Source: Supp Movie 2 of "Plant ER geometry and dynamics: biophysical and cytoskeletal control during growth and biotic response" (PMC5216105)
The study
A review of how the endoplasmic reticulum (ER), a network of membrane tubules and flattened cisternae, is arranged and moves in plant cells, how this is measured, and what may control it, including the cytoskeleton and other organelles.

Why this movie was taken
It illustrates the section on the ER and other organelles. Highly vacuolated tobacco leaf epidermal cells are filmed live by confocal microscopy; no drug treatment or mutation is mentioned. Green is GFP-HDEL, an ER luminal marker. Magenta is a different organelle marker in each of three side-by-side panels: (A) Golgi, (B) mitochondria, (C) peroxisomes; the marker proteins are not named. In C, cyan is chloroplast autofluorescence. Scale bar 5 µm. The caption gives 2 frames per second and 0–30 s, but the clock printed in the supplied frames runs from 0.00 to 3.75 s, so the true time scale is unsure.

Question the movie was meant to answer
Where are Golgi, mitochondria and peroxisomes relative to the ER over time, and how do the ER and these organelles behave?

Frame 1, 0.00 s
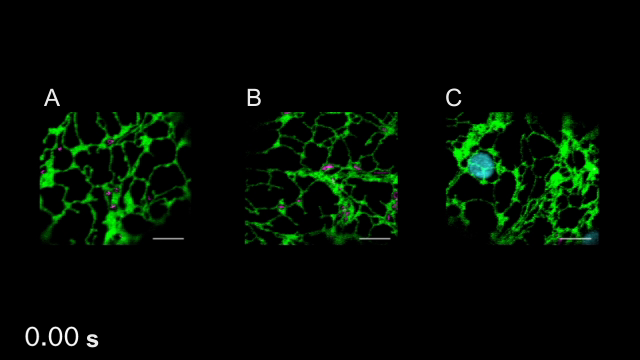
The cortical ER of these leaf epidermal cells lies in a thin layer of cytoplasm, pressed against the plasma membrane by the large central vacuole. GFP-HDEL is retained in the ER lumen, so it traces one continuous membrane system: tubules meeting at mostly three-way junctions to enclose polygons, with flattened cisternae between them. In other work on plant cells, myosin XI motors on actin drive most ER remodelling and organelle streaming, while some junctions stay anchored to the plasma membrane. Golgi bodies receive cargo from the ER and can travel with it. The movie asks whether Golgi, mitochondria and peroxisomes keep to the ER as everything moves.

At the start, the ER in the Golgi and mitochondria cells is an open tubular mesh joined to broader sheets or strands. Golgi bodies sit on or beside ER, several clustered at a wide ER region, and mitochondria gather along a thick strand and its branch, probably a streaming route over actin bundles. In the third cell, cisternae are more extensive and near-parallel tubules form a bundle. ER surrounds a chloroplast and tubules cross its face, though overlap in depth could mimic contact. Peroxisome signal is barely present: one faint body lies in dense ER at the cell's flank and another at the field's lower edge. One frame shows proximity, not attachment or motion.

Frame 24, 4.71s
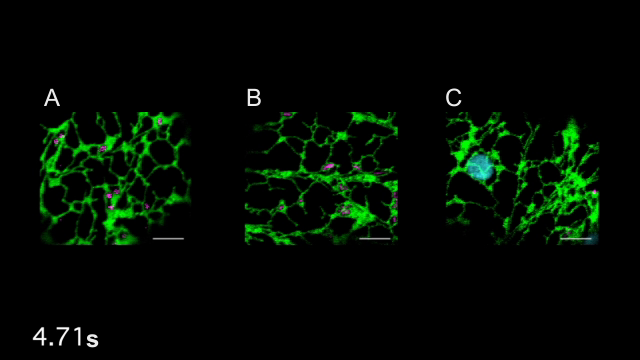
The ER reshapes faster than many of its neighbouring organelles move. In the Golgi cell, the wide ER below the central Golgi cluster partly opens into tubules, yet those three bodies barely shift. Others travel several micrometres along ER near the cell's flank or enter the field, so Golgi mobility is local, probably set by which bodies engage actin–myosin transport.

In the mitochondria cell, ER spreads into a cisterna at the branch's end while the sheet at its base thins. Most mitochondria hold position, which weakens my streaming-route idea for them, though ER may still flow there.

In the third cell, cisternae beside the chloroplast give way to mesh and the bundled tubules rearrange. The chloroplast stays put and tubules on its face change shape but persist, favouring close association over chance overlap. Two peroxisomes come into view side by side in dense ER at the flank, and each covers about 2 µm in 1.5 s. The brighter then slows while the dimmer slips past the field's edge. Tethering or local confinement could slow the bright one. Successive images are half a second apart, so its first micrometres pass at about 2 µm/s, a rate myosin could supply.

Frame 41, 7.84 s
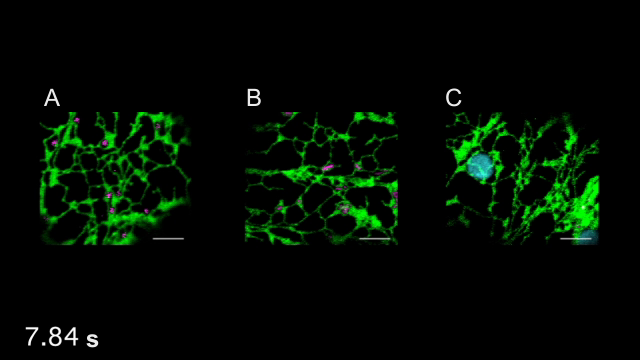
In the peroxisome cell, ER and a peroxisome begin moving together. The peroxisome stays parked at the edge of the dense ER while cisternae rearrange beside it. Late in the interval it travels about 2.5 µm toward the second chloroplast, as the main cisternal mass shifts and spreads in the same direction. A dimmer peroxisome drifts more slowly nearby. Pause and release suits intermittent tethering or motor engagement; shared streaming could carry both without direct attachment. The first chloroplast remains fixed with ER around it.

Golgi bodies also behave individually: one of the pair near the cell's flank departs late, moving about 3–4 µm along ER, while its partner and the central three stay as the ER around them becomes a finer mesh.

Most mitochondria again hold position while the thick ER strand redistributes and a lower cisterna resolves into parallel tubules. ER remodelling therefore need not drag nearby organelles, even though some movements coincide.

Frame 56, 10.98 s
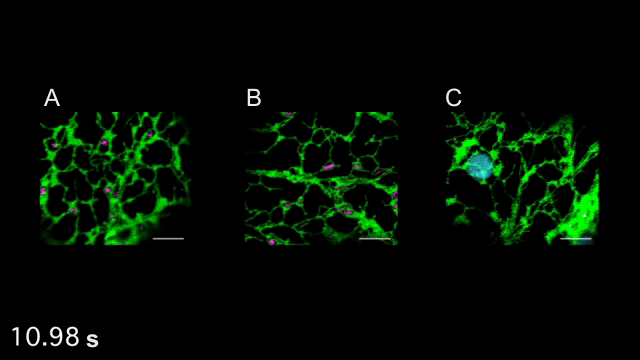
Organelles sharing one stretch of ER now pass one another, so ER flow alone does not set their paths. In the third cell, ER consolidates into a broad cisterna beside the second chloroplast as the adjoining mesh opens. A dim peroxisome that has entered this dense ER from the flank comes within about 1 µm of the bright one, then passes it and continues inward until nearly 3 µm separates them, covering about 5 µm in 3 s. The bright one shifts only about 1 µm, which suggests separate motor engagement or tethering rather than shared streaming. The first chloroplast keeps its surrounding ER, and a forked tubule still crosses its face at the end, which again favours close association.

A Golgi body enters from the cell's flank, runs at least 3.5 µm inward in 1.5 s and stops; two of the central bodies barely move. At about 2.4 µm/s, the run probably reflects brief actin–myosin transport.

Most mitochondria stay put while the thick ER strand thins and a cisterna narrows. One newcomer slides about 1–2 µm, then settles.

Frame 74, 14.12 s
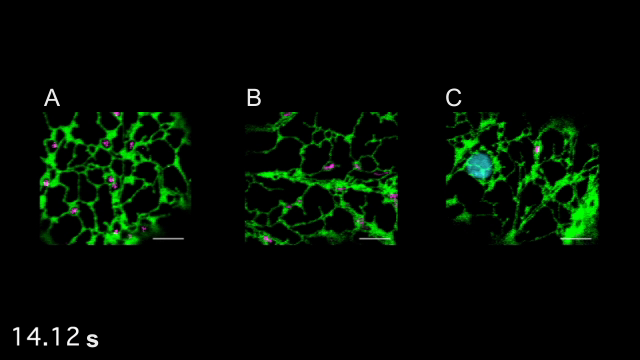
A peroxisome makes a fast run and then stops within ER in the third cell. It emerges from a blurred ER patch near the upper flank, probably from another depth, travels about 3 µm inward in a single half-second, then slows to short steps over roughly another 2 µm. As it slows, a narrow ER strand organises beside and below it, and by the end ER borders it closely. This suggests capture by ER or release from actin–myosin transport, though contact is unresolved. Meanwhile the dense cisterna shrinks and opens, and its second chloroplast and dim peroxisomes fade from view, possibly by leaving the focal plane. Tubules still cross the first chloroplast's face.

The central Golgi cluster splits: two bodies shift together by 1–2 µm while the third drifts about 2.5 µm the opposite way, into the dense ER below, so their anchorage is not permanent and no single flow carries them. Another Golgi body moves about 3 µm inward and settles.

Most mitochondria stay put, but one slides about 2.5 µm along the branch as its terminal cisterna thins, partly reviving the transport-route idea there.

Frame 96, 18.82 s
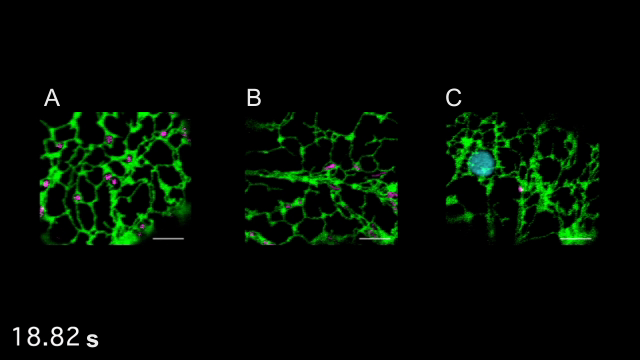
The peroxisome that had just stopped resumes travel within ER in stages, so its stop was a pause, not lasting capture as I suggested. It creeps back about 1.5 µm, advances about 3 µm in a single half-second along a thin ER strand, pauses, then covers roughly 5 µm in the last second to reach the head of a pair of parallel tubules. The reversal and bursts suggest intermittent myosin engagement with actin, probably along tracks the ER also follows, though brief ER tethering could explain the pauses. Meanwhile, the dense cisterna shrinks, long strands give way to mesh, and a new ER strand extends from beside the fixed chloroplast.

The wide ER below the central Golgi pair opens into elongated polygons, while the pair shifts only slightly. A nearby Golgi body moves about 2 µm, and another enters and travels inward along ER.

The thick strand in the mitochondria cell swells locally, then resolves into finer parallel tubules. Most mitochondria hold position, again separating ER remodelling from mitochondrial transport.

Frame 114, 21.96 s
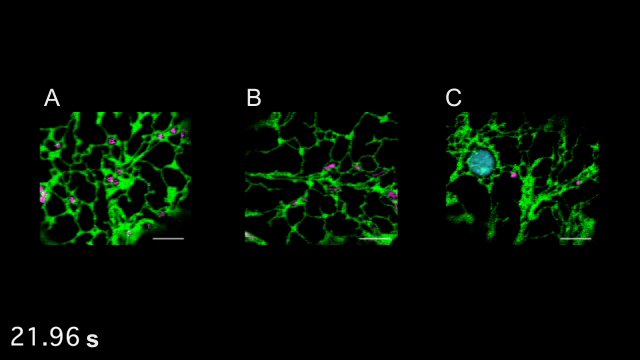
Peroxisome transport and ER bundling now share a route in the third cell, while a second peroxisome follows a different course. ER mesh beside the chloroplast gathers into a dense, partly perforated cisterna with a thick strand reaching the flank. A peroxisome enters at that flank and runs about 4 µm inward along the strand, probably because the same actin bundle guides both. The earlier peroxisome instead leaves the parallel tubules and creeps about 2.5 µm toward the chloroplast, ending among thin tubules near its ER halo. Slow motor movement or drag by reshaping ER could explain this; it does not reach the chloroplast.

In the Golgi cell, near-parallel ER strands extend from the central pair toward the flank, and a neighbouring Golgi body moves about 2.5 µm to join them. The pair barely shifts, again suggesting local restraint.

The thick strand in the mitochondria cell thins to fewer tubules, but most mitochondria stay put, so their positions do not depend on its bulk.

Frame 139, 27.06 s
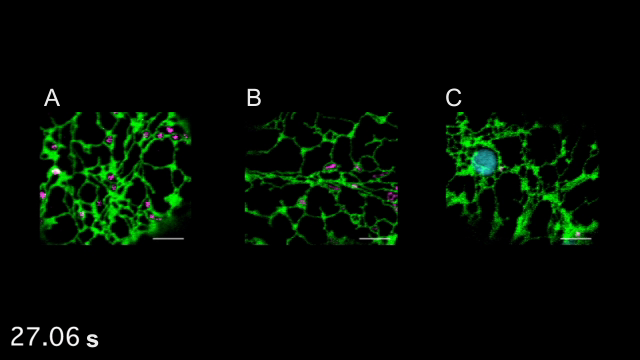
A peroxisome now reaches the ER halo of the chloroplast and parks there, extending the approach I had described as falling short. It covers about 2 µm in the first second, then stays roughly 1 µm from the chloroplast's edge. In other leaf cells, peroxisomes beside chloroplasts are harder to trap and move with optical tweezers than isolated ones (PMC4809892), which suits their shared photorespiration; capture here is plausible, but its dimming means it may be slipping out of focus. The peroxisome on the thick strand does the opposite: it leaves the strand and races about 8 µm in one second toward the lower flank, then fades. ER afterwards fills in a strand along that path while the thick strand loosens, so the peroxisome led and the ER followed. Dense ER gathers at the lower flank, where a chloroplast and a peroxisome, perhaps the same one, come into view.

In the Golgi cell, the dense ER below the central cluster opens into small polygons. One Golgi body leaves the cluster, moves about 3 µm into this mesh and settles, while two stay. Another departs a flank cluster, moves about 3 µm, then stops. Restraint therefore acts body by body.

In the mitochondria cell, one mitochondrion leaves a flank cluster and travels about 6 µm along the strand, reaching about 3 µm/s, then pauses. The strand separates into parallel tubules, and most other mitochondria hold position.

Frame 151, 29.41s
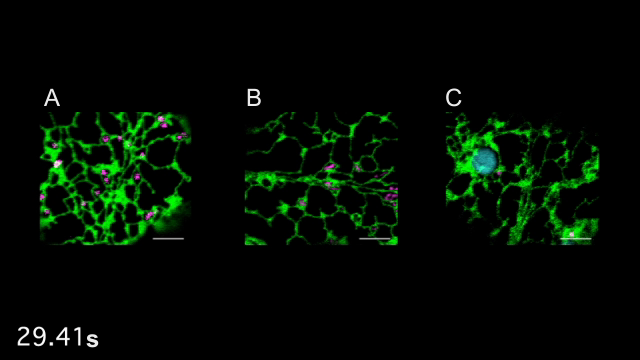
The chloroplast-side peroxisome stays captured while ER around it is rebuilt. It slides about 1 µm along the chloroplast rim midway, then holds there. It remains visible, which weakens my worry that it was leaving focus. Its persistence suggests tethering to the chloroplast or local ER, though contact is unresolved. Meanwhile ER thickens on the chloroplast's far side, and lower tubules regroup into a near-parallel bundle, probably along actin. The other peroxisome drifts about 1 µm within its dense ER.

In the Golgi cell, one of the lower flank pair rests, then runs about 4.5 µm along ER and stops, while its partner stays. This fits motor engagement by single bodies. The two central bodies shift together by about 1 µm as ER below them condenses.

In the mitochondria cell, parallel tubules gather into a thicker strand toward one flank. The travelling mitochondrion resumes its run, covering about 4 µm along the strand in 2.5 s and sliding past an elongated neighbour. Both remain distinct at the end, so nothing here shows fusion. Most others stay put.

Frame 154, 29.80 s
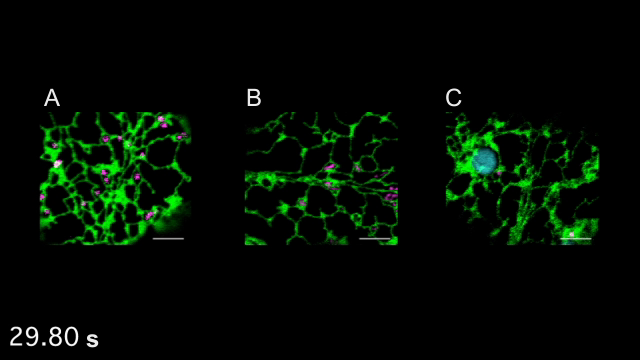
Neither the ER nor any organelle visibly changes in this last step. All three cells look the same down to the fine texture of the GFP-HDEL and organelle signals, so this is a repeated image and not a real pause in streaming. It therefore adds no evidence that the peroxisome beside the chloroplast, or the parked Golgi bodies and mitochondria, are tethered.

The clock ending near 30 s fits the caption's duration and 61 images half a second apart. On that scale the recent Golgi run of about 4.5 µm took 1.5 s, averaging about 3 µm/s. In Arabidopsis epidermis, single Golgi bodies have been tracked at average speeds of up to 6.9 µm/s (PMC13012880), so myosin-driven transport on actin is plausible.

Across the movie, Golgi bodies and peroxisomes stay mostly on or beside ER but stop and start individually, while most mitochondria hold still as ER remodels and a few travel. Shared tracks with separate motor engagement or tethering would explain this, but neither actin nor contact sites are labelled.

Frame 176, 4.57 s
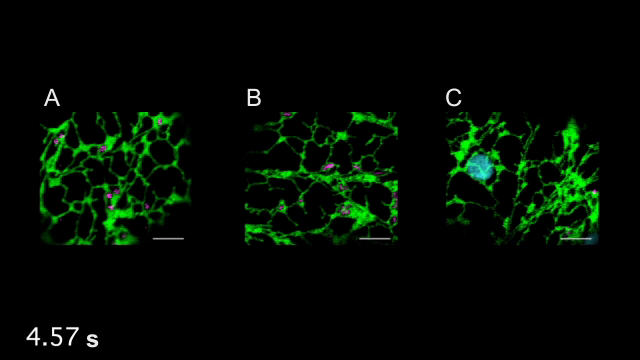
The movie has restarted, so the abrupt change in all three cells is not a biological event, but it lets the two ends of the 30 s be compared. Golgi bodies are roughly twice as numerous at the end, suggesting net delivery to this cortex, though focus may contribute. Two mitochondria beside the thick strand occupy almost the same places at both ends, within about 0.4 µm, so they are probably held while ER is rebuilt around them.

The third cell corrects me: its "fixed" chloroplast shifts just under 1 µm overall, and the branched ER tubules that span its face here are reduced to a short forked remnant near one rim at the end, so that association is remodelled but not wholly lost.

In the replayed opening, two neighbouring peroxisomes move together through dense ER, the brighter covering about 2 µm in one second before slowing, which suggests shared transport followed by release or tethering. A flank Golgi body similarly travels about 4 µm toward another.

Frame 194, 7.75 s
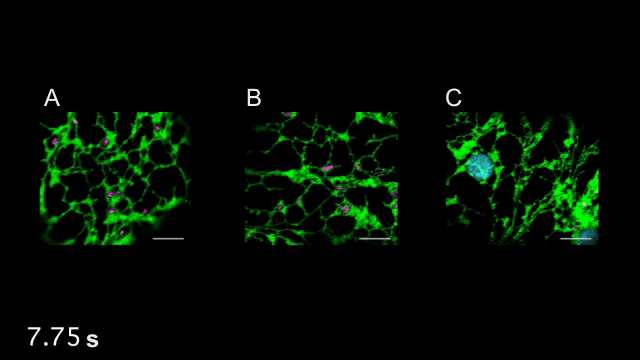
This replay of the stretch near 4.7–7.8 s shows the ER rearranging before the peroxisome moves, so ER reshaping alone does not carry it. By 5.36 s the ER condenses into a cisterna beside the parked bright peroxisome, and by 6.16 s that cisterna loosens, yet the peroxisome has hardly shifted. It then covers about 2 µm by 7.35 s, roughly 1.7 µm/s, as ER mass gathers along its path. The second chloroplast edges about 1 µm further into view, so a wider stretch of cytoplasm may be moving.

The dim peroxisome drifts about 1 µm the opposite way and the two converge, which weakens my earlier idea of one stream carrying both. Separate actin tracks or local restraint fit better.

A flank Golgi body leaves its partner after 6.16 s, travelling about 3 µm, probably by myosin, while the central three hold. Along the thick strand, the ER thickening shifts past mitochondria that stay put, again suggesting they are independently restrained.

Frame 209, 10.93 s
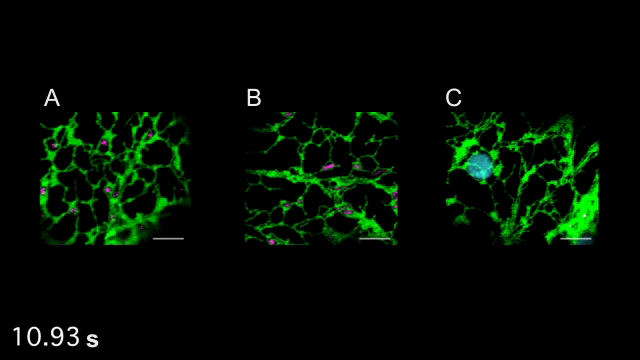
One peroxisome overtakes another here, so movement within one patch of ER is not a single shared stream. In the third cell, a dim peroxisome enters from the flank near 7.5 s, closes to less than 1 µm from the bright one at 9.0 s, then passes it and continues to the sheet's inner margin. As far as half-second steps can tell, it keeps one direction throughout and averages about 2 µm/s. The bright one moves only about 1.5 µm and stops, so nearly 3 µm separates them by 10.5 s. Separate motor engagement, or a tether on the bright one, would explain this, though an ER lobe spreads inward and may carry the dim one. The second chloroplast also recedes, so its earlier advance was temporary.

Near the upper flank, a small cisterna draws out into a strand that meets a diagonal ER strand by 10.13 s, probably along actin.

A Golgi body entering from the flank covers about 3.5 µm in 1.5 s, then parks, a rate plausible for myosin. The central pair holds. Most mitochondria stay put as the thick ER strand thins beside them.

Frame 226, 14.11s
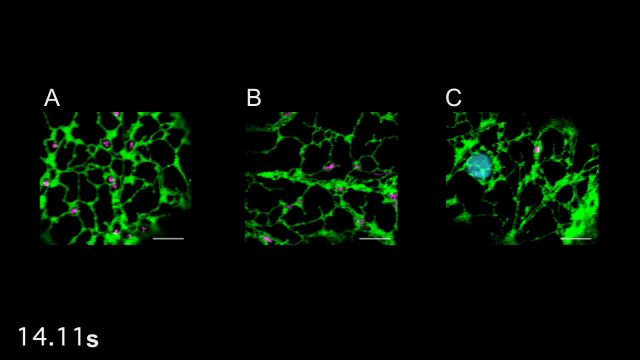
The entering peroxisome switches from fast transport to slow creep within ER. It emerges from the blurred upper-flank ER, covers about 3 µm between two images half a second apart, about 6 µm/s, then only about 2 µm over the next 2 s. Fast myosin transport on actin followed by tethering or motor disengagement would fit. The diagonal ER strand there breaks into curved tubules as it arrives, and ER then gathers beneath it, so the strand is not a lasting track.

At the lower flank, the dense cisterna recedes and its bright peroxisome drifts about 2 µm the same way before vanishing. The second chloroplast fades too, so my focus-loss explanation should include shared cytoplasmic movement.

One Golgi body waits until 11.72 s, runs about 2.5 µm in about 1 s and parks. The central pair creeps 1–2 µm together while the third member of the cluster drifts about 2.5 µm the opposite way, showing control over distances of a few micrometres. One mitochondrion slides about 2.5 µm along the branch more steadily, at roughly 0.9 µm/s; most stay put.

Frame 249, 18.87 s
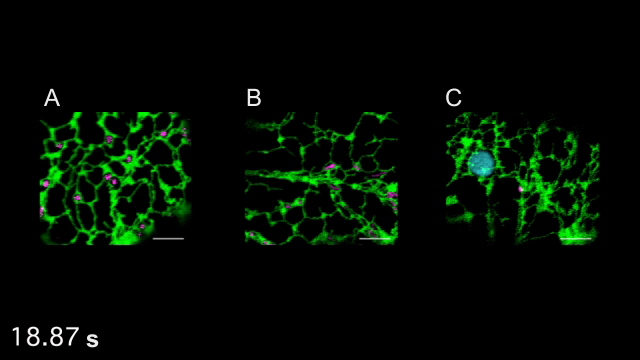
The peroxisome behaves as if it engages its motor in bursts, because its travel changes far more than its surroundings. It backs up about 1.5 µm in small steps until 17 s, then advances about 3 µm in one half-second, nearly 7 µm/s, and pauses until 18 s beside a newly thickened ER hub. The next second carries it about 5 µm, at about 5 µm/s. Tobacco myosin XI moves at about 7 µm/s in vitro (PMC3437519), so re-engagement with actin is likely. The last run follows the course of an ER strand present since 14.11 s, suggesting a more lasting shared route than the diagonal strand offered.

A new ER strand extends from beside the chloroplast by 17.28 s, then thickens, while the forked tubule on the chloroplast's face is reshaped but still spans it.

Golgi bodies also wait before moving: one shifts about 2 µm only after 17.28 s, and a newcomer pauses near the flank before running inward. The central pair barely shifts.

The mitochondria cell's thick strand swells, then splits into parallel tubules beside a mitochondrion that stays put.

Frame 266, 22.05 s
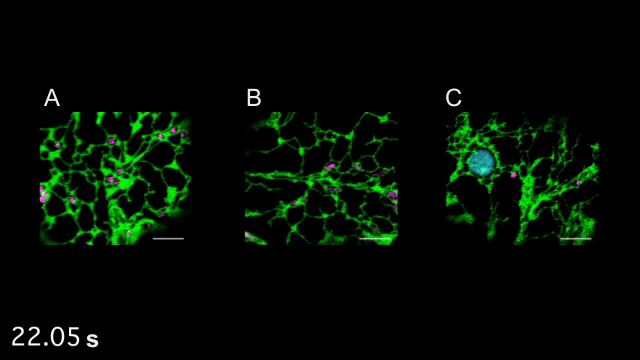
In the third cell, the ER forms its route before a peroxisome uses it, which strengthens my idea that both follow an existing actin bundle. Strands reaching the flank converge on a hub by 20.07 s; a peroxisome enters along them at 20.46 s and covers about 4 µm in 1.5 s, roughly 2.8 µm/s, plausible for myosin XI. As the hub swells into a perforated cisterna, ER membrane is probably gathering along the same tracks, so the peroxisome is unlikely to be dragging the strand.

The earlier peroxisome covers most of its 2.5 µm toward the chloroplast before that cisterna fills, then slows, still about 3.5 µm from the chloroplast's edge. This order weakens my earlier suggestion that the reshaping ER drags it, though a small adjoining lobe could still pull.

In the Golgi cell, parallel strands appear between 20.46 and 21.26 s as one Golgi body creeps in toward the steady central pair. Several bodies now line the flank end, suggesting recruitment to this route.

Most mitochondria again stay put as the thick strand thins.

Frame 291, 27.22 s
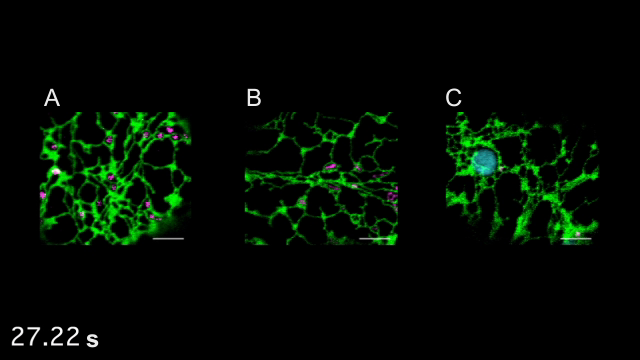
In the Golgi cell, the ER opens its space before a Golgi body enters it, so Golgi movement is not needed to remodel that ER. The dense ER below the central cluster is already splitting into small polygons by 24.83 s; one Golgi body then covers most of its 3 µm into this mesh by 26.42 s, peaking near 1.6 µm/s, and slows. Two partners stay, so a tether or disengaged motor probably holds them. Departures elsewhere are staggered: a flank body leaves its cluster between 23.64 and 24.83 s, and one at the lower flank waits until 24.83 s.

The third cell shows the reverse order. The peroxisome on the thick strand swerves off it and runs about 8 µm in one second toward the lower flank, with steps near 9 and 7 µm/s, where only a few thin tubules lie; ER then fills in a strand along its path. Fast myosin transport, perhaps added to streaming, would fit, with ER following the same actin. The other peroxisome covers nearly 2 µm, at first about 2.3 µm/s, and parks roughly 1 µm from the chloroplast for over 4 s, which fits myosin better than the slow drag I considered earlier.

One mitochondrion leaves a flank cluster after 23.5 s, travels about 6 µm along the separating strand, then pauses. Most others stay put, so mitochondrial transport is selective too.

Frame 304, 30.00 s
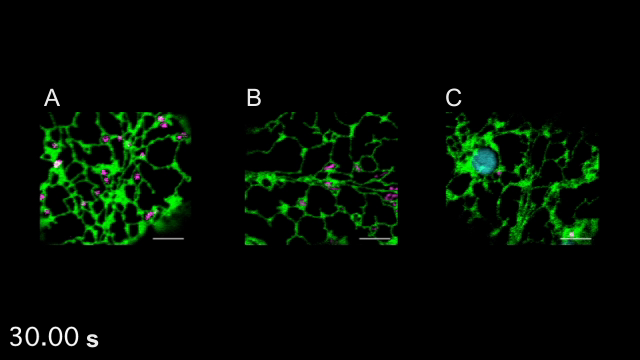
A peroxisome slides around the chloroplast without moving away from it, which is better evidence for a flexible tether than its parking alone. It holds until 28.01 s, shifts about 1 µm along the rim by 28.41 s, then holds again, with its centre always about 1 µm from the chloroplast's edge. Confinement by the ER halo would look similar. ER on the chloroplast's far side starts to thicken about a second before the slide and continues after it, so a local pull or push from that rearrangement cannot be excluded.

In the Golgi cell, one of the lower flank pair creeps about 1 µm, then covers some 3.5 µm in one second and stops, peaking near 4.6 µm/s. My earlier average therefore understated a burst typical of myosin transport. Its partner stays. The central pair shifts about 1 µm as ER condenses below, perhaps pulled by it.

The travelling mitochondrion resumes after its pause and moves about 4 µm in steps, sliding past an elongated neighbour that stays put, in the direction where the ER strand thickens, suggesting a shared actin track. Most others hold.

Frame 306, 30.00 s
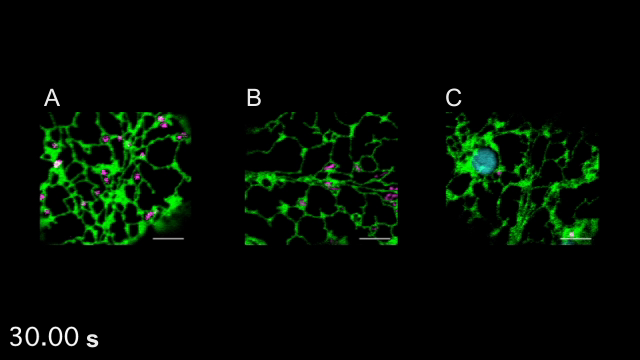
Neither the ER nor any organelle moves between these two images: the clock stays at 30.00 s and all three cells match in fine detail, so this is the movie's held last frame and not a pause in streaming. It adds no support for tethering of the chloroplast-side peroxisome, the parked Golgi bodies or the mitochondria.

The held frame does show where Golgi bodies end up. Those in the close-up all lie on or within a fraction of a micrometre of ER, some at the edges of cisternae, such as the central pair, and others along tubules or near junctions. That suits cargo exchange between ER and Golgi, known from other work, though about two-thirds of this field lies within half a micrometre of ER, so proximity alone cannot show attachment.

Repeats only hold each image on screen; the images themselves are evenly spaced at half a second with none skipped. Displacements of about 3–4.5 µm between successive images are therefore real bursts of about 6–9 µm/s, if each organelle is the same one. Tobacco myosin XI moves at about 7 µm/s in vitro (PMC3437519), so most lie within its reach, while the fastest may include streaming.

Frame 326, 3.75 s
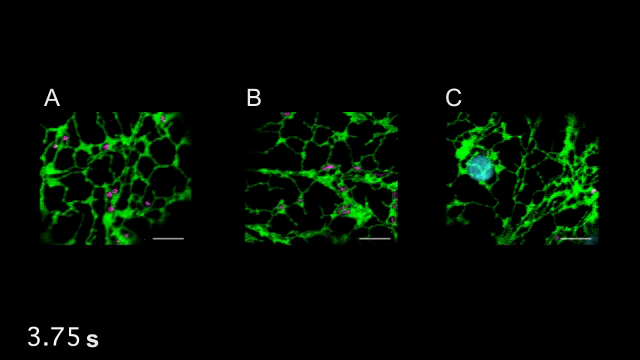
The movie loops again, so this repeats the same cells and supplies only finer order, not new evidence. In the mitochondria cell, the ER sheet at the branch base persists until 2.17 s, then thins by 2.57 s as the branch thickens and a cisterna fills out at its end. Membrane and lumen may pass along the branch, though local sheet-tubule conversion would look alike. The mitochondria there mostly hold position.

In the third cell, the cisterna next to the chloroplast becomes mesh at its far end by 2.17 s while its near end stays compact, so sheet-to-tubule conversion is local, perhaps because the chloroplast side is anchored. Tubules on the chloroplast's face reshape but persist.

I said two peroxisomes moved together here, but the bright one covers about 1.6 µm between 1.38 and 2.17 s against about 1 µm for the dim one. They never merge: the dim one, after drawing to about 1 µm away, carries on past the field's edge by 3.36 s, while the bright one slows inside the ER. A uniform flow would not predict this; separate motor engagement probably contributes.

